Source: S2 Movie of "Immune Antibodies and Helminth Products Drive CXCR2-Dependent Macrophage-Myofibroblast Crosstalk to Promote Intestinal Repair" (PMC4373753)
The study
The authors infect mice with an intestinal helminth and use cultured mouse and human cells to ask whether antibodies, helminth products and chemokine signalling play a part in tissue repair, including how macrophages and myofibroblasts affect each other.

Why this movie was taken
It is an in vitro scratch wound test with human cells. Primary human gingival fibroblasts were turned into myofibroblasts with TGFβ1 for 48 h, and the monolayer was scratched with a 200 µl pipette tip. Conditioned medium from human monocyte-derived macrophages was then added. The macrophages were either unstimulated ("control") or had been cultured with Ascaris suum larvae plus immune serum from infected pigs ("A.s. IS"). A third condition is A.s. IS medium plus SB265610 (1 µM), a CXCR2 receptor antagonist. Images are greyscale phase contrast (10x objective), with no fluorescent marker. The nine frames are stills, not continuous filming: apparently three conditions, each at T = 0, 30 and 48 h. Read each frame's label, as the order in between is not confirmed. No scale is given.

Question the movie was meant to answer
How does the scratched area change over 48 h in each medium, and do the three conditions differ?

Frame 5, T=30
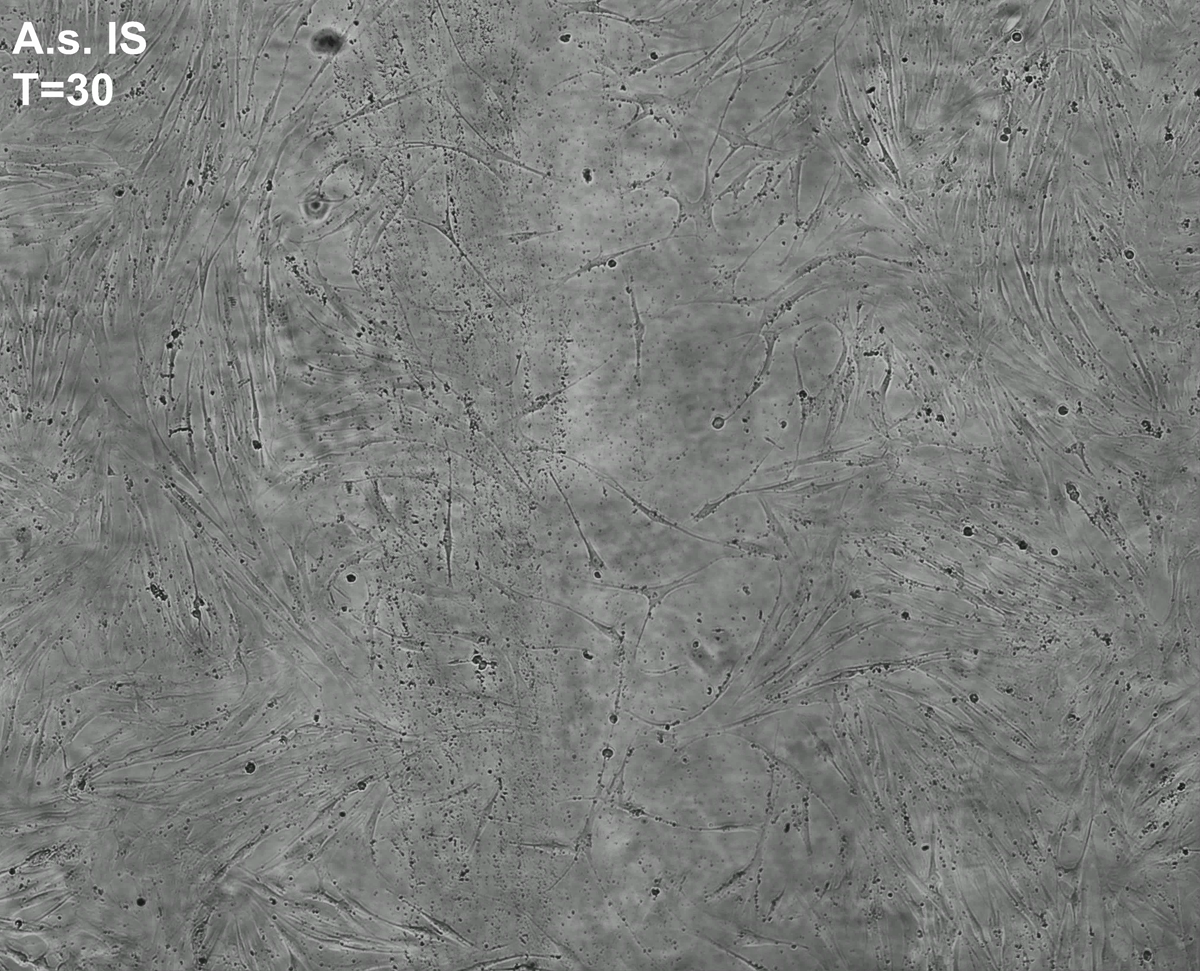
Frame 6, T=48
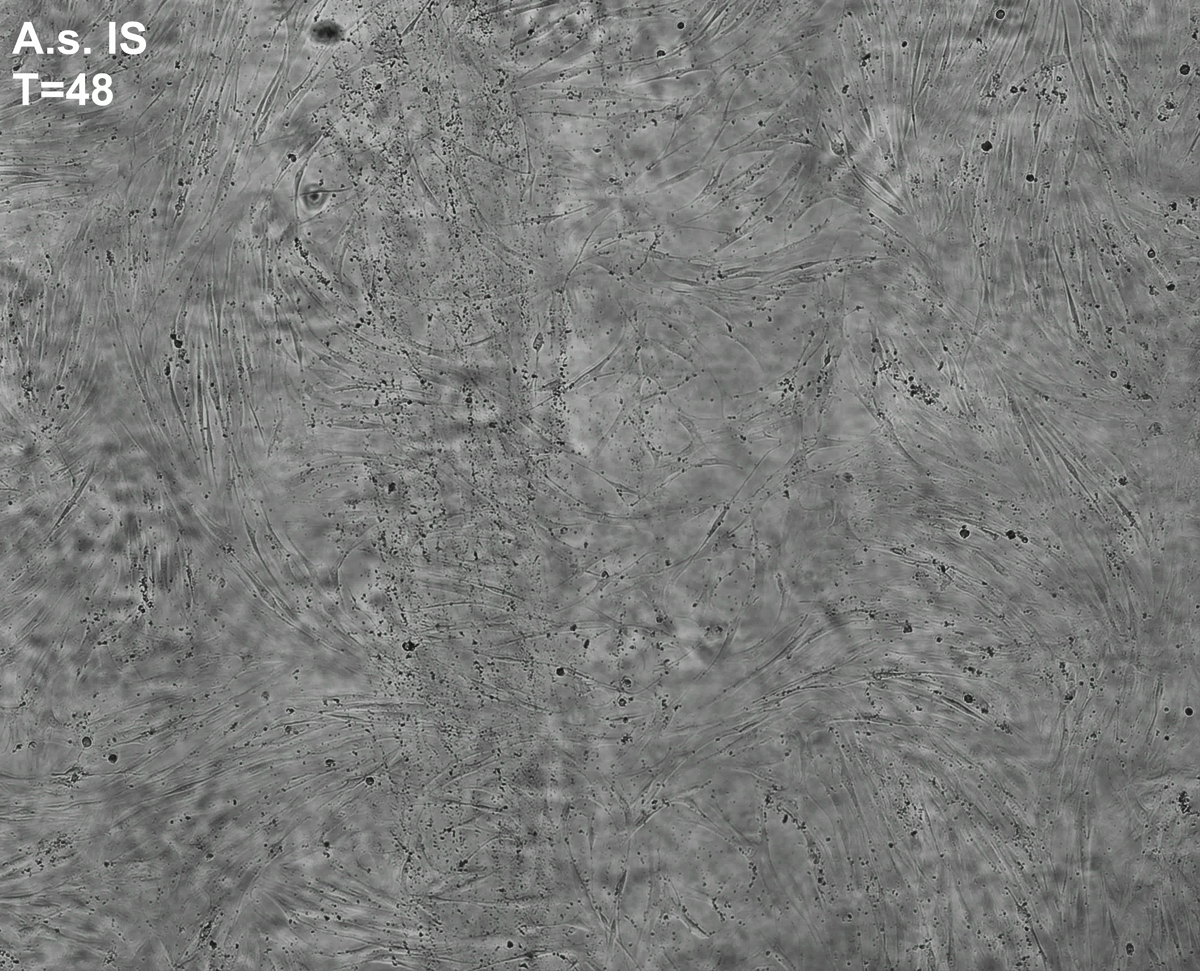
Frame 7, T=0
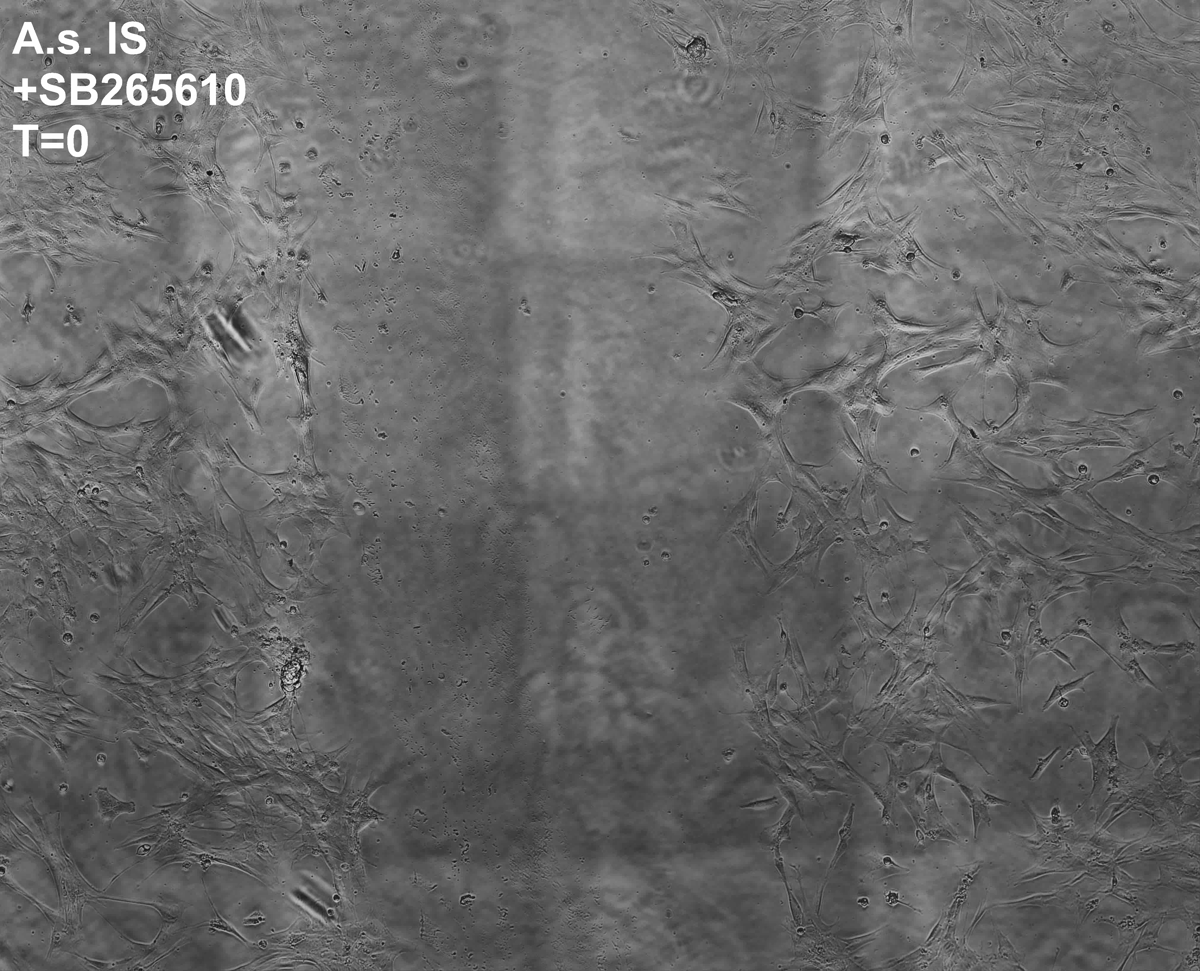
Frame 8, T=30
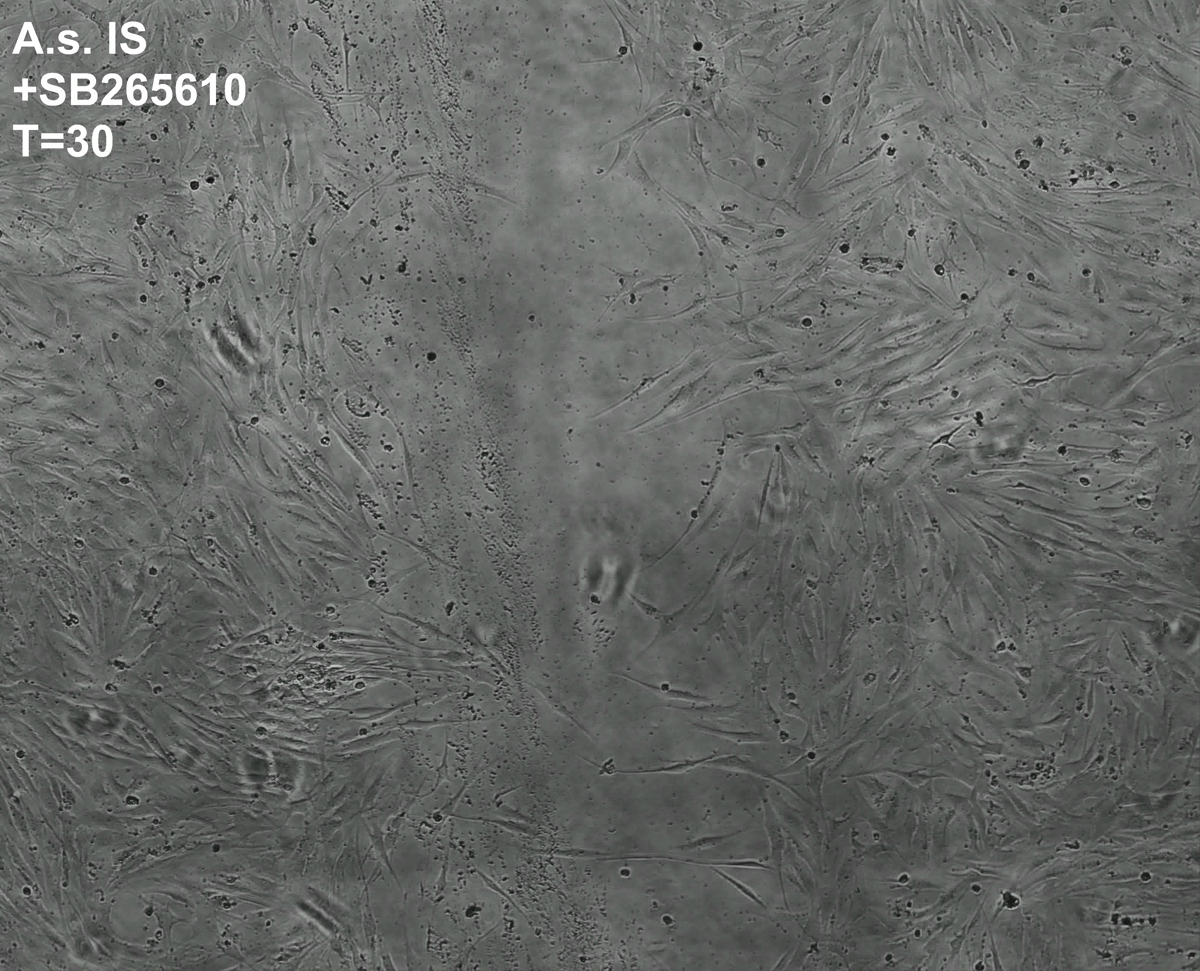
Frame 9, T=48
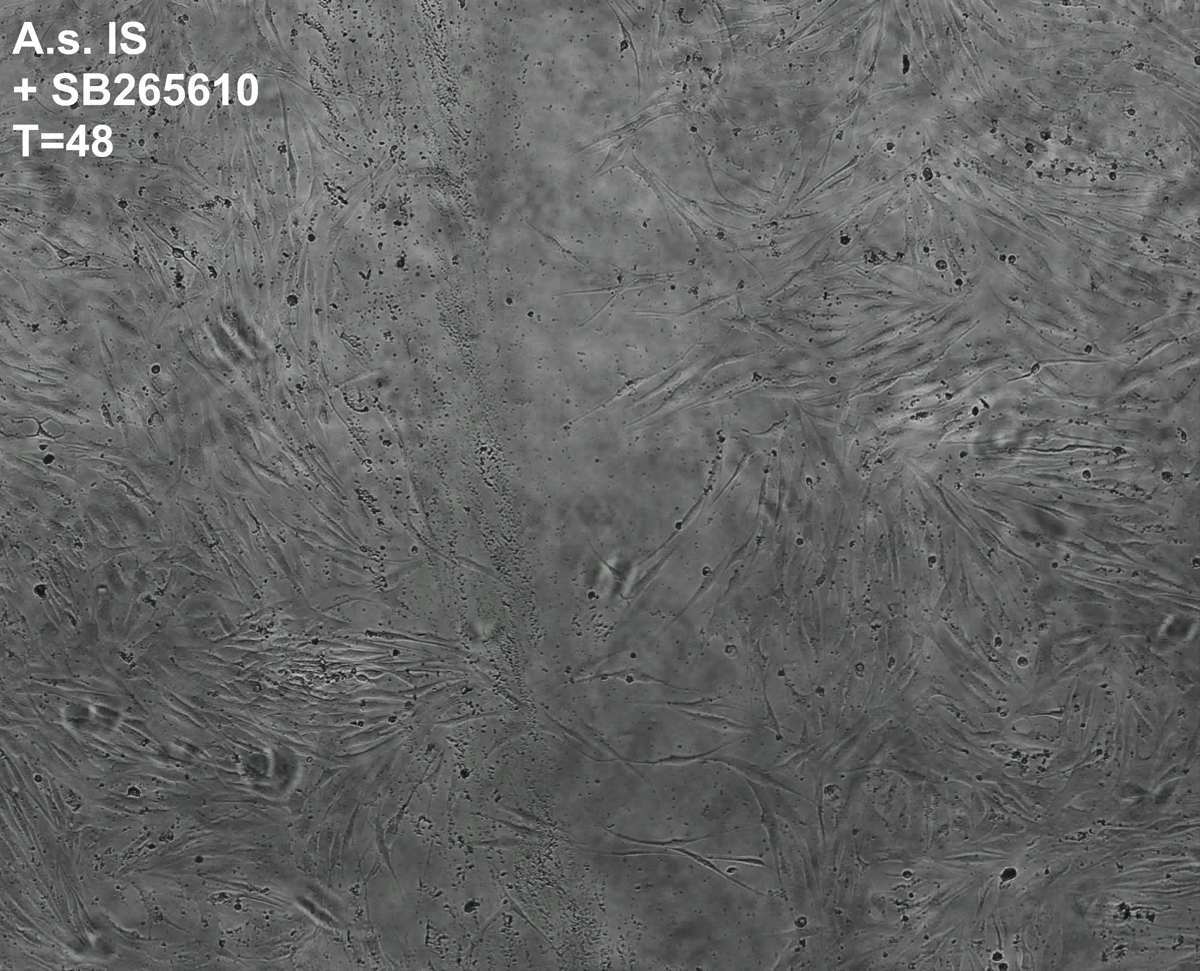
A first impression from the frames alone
CXCR2-blocked fibroblasts seem to park after 30 h: much of the cell arrangement is still recognisable 18 h later. Seen: between 30 and 48 h the fan-shaped bundle, the slender diagonal cell at the debris line and the opposing thin cell keep nearly the same positions and angles. A few leaders elsewhere move or retract. Over the same interval the control cells are rearranged so much that few can be matched, and the uninhibited A.s. IS cells rebuild the centre. Inference: the inhibitor well may not be uniformly slow. It may advance early and then stall, with CXCR2 input needed to keep cells moving once they are crowded or at the track edge. Loss of drug activity over time would be expected to do the opposite. Alternatives are jamming in the dense flank, stronger adhesion, or an interval shorter than labelled. The notes describe a shortfall in closure but not this loss of cell turnover.

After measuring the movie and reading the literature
Some CXCR2-blocked wound-edge cells barely moved late on
In the one human scratch wound given the CXCR2 blocker, 3 of 8 chosen cell features clearly stayed put between the pictures labelled 30 h and 48 h, and the cell layer changed less there than in the two other wells, but nothing here shows that the drug stopped the cells and the paper's pooled curve keeps closing.

The tests that the drug claim needs cannot be run here: replicate wells, inhibitor in control medium, delayed inhibitor and continuous tracking are absent. The pooled closure curve also goes against a late stop. By my reading, mean wound area with the antagonist falls from about 55% to 31% between 30 and 48 h, close to its earlier rate and to control's; the mouse curve also keeps falling.

The first reader saw that much of the arrangement in the antagonist well was still recognisable 18 h later. This holds in part. With granules masked, 3 of 8 features chosen by eye clearly stay in place: two right-hand leaders and the lower bridging cell. The diagonal cell at the debris line is marginal. Four do not stay: the upper bridge moved about 17 px, the dotted cell and bundle body match only 19 and 39 px away, and the bundle end fails. Unmasked, 7 of 8 seemed fixed within 1 px, so debris made part of the stillness. The fan keeps its direction, but so do cells in the other wells.

Because those features were chosen in one well, I picked landmarks by the same automatic rule in all three. They were in place in 18 of 42 with antagonist, 13 of 42 in control and 6 of 37 in uninhibited A.s. IS medium. The lead over control is modest. Flank line correlation separates the wells more: 0.144, 0.061 and 0.054, with 0.047 in the antagonist field from 0 to 30 h. Patch-match intervals for antagonist and A.s. IS overlap. Matching patches on line density, out-of-focus texture or contrast leaves the antagonist well higher in 24 of 24 bins. Bins are not independent and the field is one, but crowding and focus alone are weaker explanations than I first thought.

What is seen is reduced change in one field, including a few nearly stationary cells. What is untested is cause and mechanism. General slowing by the antagonist, already plotted as area, and variation between wells both fit. A shorter interval than labelled remains possible; turnover of loose bodies does not suggest it, but is weak evidence. The mouse movie cannot be compared, since its other pairs do not register.

CXCR2-dependent fibroblast migration is known from the source and from dermal fibroblasts, with a contrary report in scleral fibroblasts. Only the one-field, cell-level description is additional. I put a CXCR2-specific late arrest of individual cells at about 8%.

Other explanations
1) Interval shorter than labelled or frames mislabelled, about 15%. For: some near-zero displacements; the paper also sampled 24 h. Against: loose round bodies turned over much as elsewhere (12% persisted; control 17%, A.s. IS 3%), a weak test since handling moves them. 2) Fixed debris, focus or illumination as the whole effect, about 12%. For: masking removed several matches; granule persistence differs between wells; A.s. IS has more out-of-focus texture (median 4.89 vs 4.08 SB). Against: SB stays higher after matching on waves and contrast; 0-30 h is low. 3) CXCR2 input specifically needed for late or crowded movement, about 8%. For: the SB signal. Against: closure continues, one well, modest lead over control landmarks, no inhibitor-only or delayed-drug well. 4) Crowding or jamming alone, about 3%: the test came out against it, since SB exceeds both wells in 8 of 8 line-density bins; line density is only a proxy for cell number. 5) Toxicity or stronger adhesion, about 2%: untestable in stills.

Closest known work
Nearest: PMC4373753 (opened; source): same wells, CXCR2 antagonist slows area closure; no cell-level displacement found, and its mean curve shows no late stall. PMC11012285 (opened passages): human dermal fibroblasts, CXCR2 raises migration, tested with anti-CXCR2; no late arrest seen in the passages. PMC9716229 (opened passages): scleral fibroblasts, CXCR2 might inhibit migration via FAK/MLC2, no significant motility change on knockdown; opposite direction. PMC5990758 (opened passages): crowding slows epithelial MDCK sheets; another cell type. PMC13647129 (search abstract only): CXCR2 knockdown slows PANC-1 closure. Left as new: only a one-field, cell-level description that some edge cells stay in place from 30 to 48 h.

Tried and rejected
Unmasked landmarks: 7 of 8 within 1 px, partly granules; masked, only 3 of 8 clear. 'Fan bundle is the same cells': rejected. Crowding as the main explanation: favoured at first, withdrawn after density matching. Focus and contrast as the whole explanation: reduced by matching. Whole-field correlation and orientation as sole measures: debris and alignment dominate. Wound segmentation failed. Mouse comparison failed because non-SB pairs do not register. Checks gave no usable measurement.

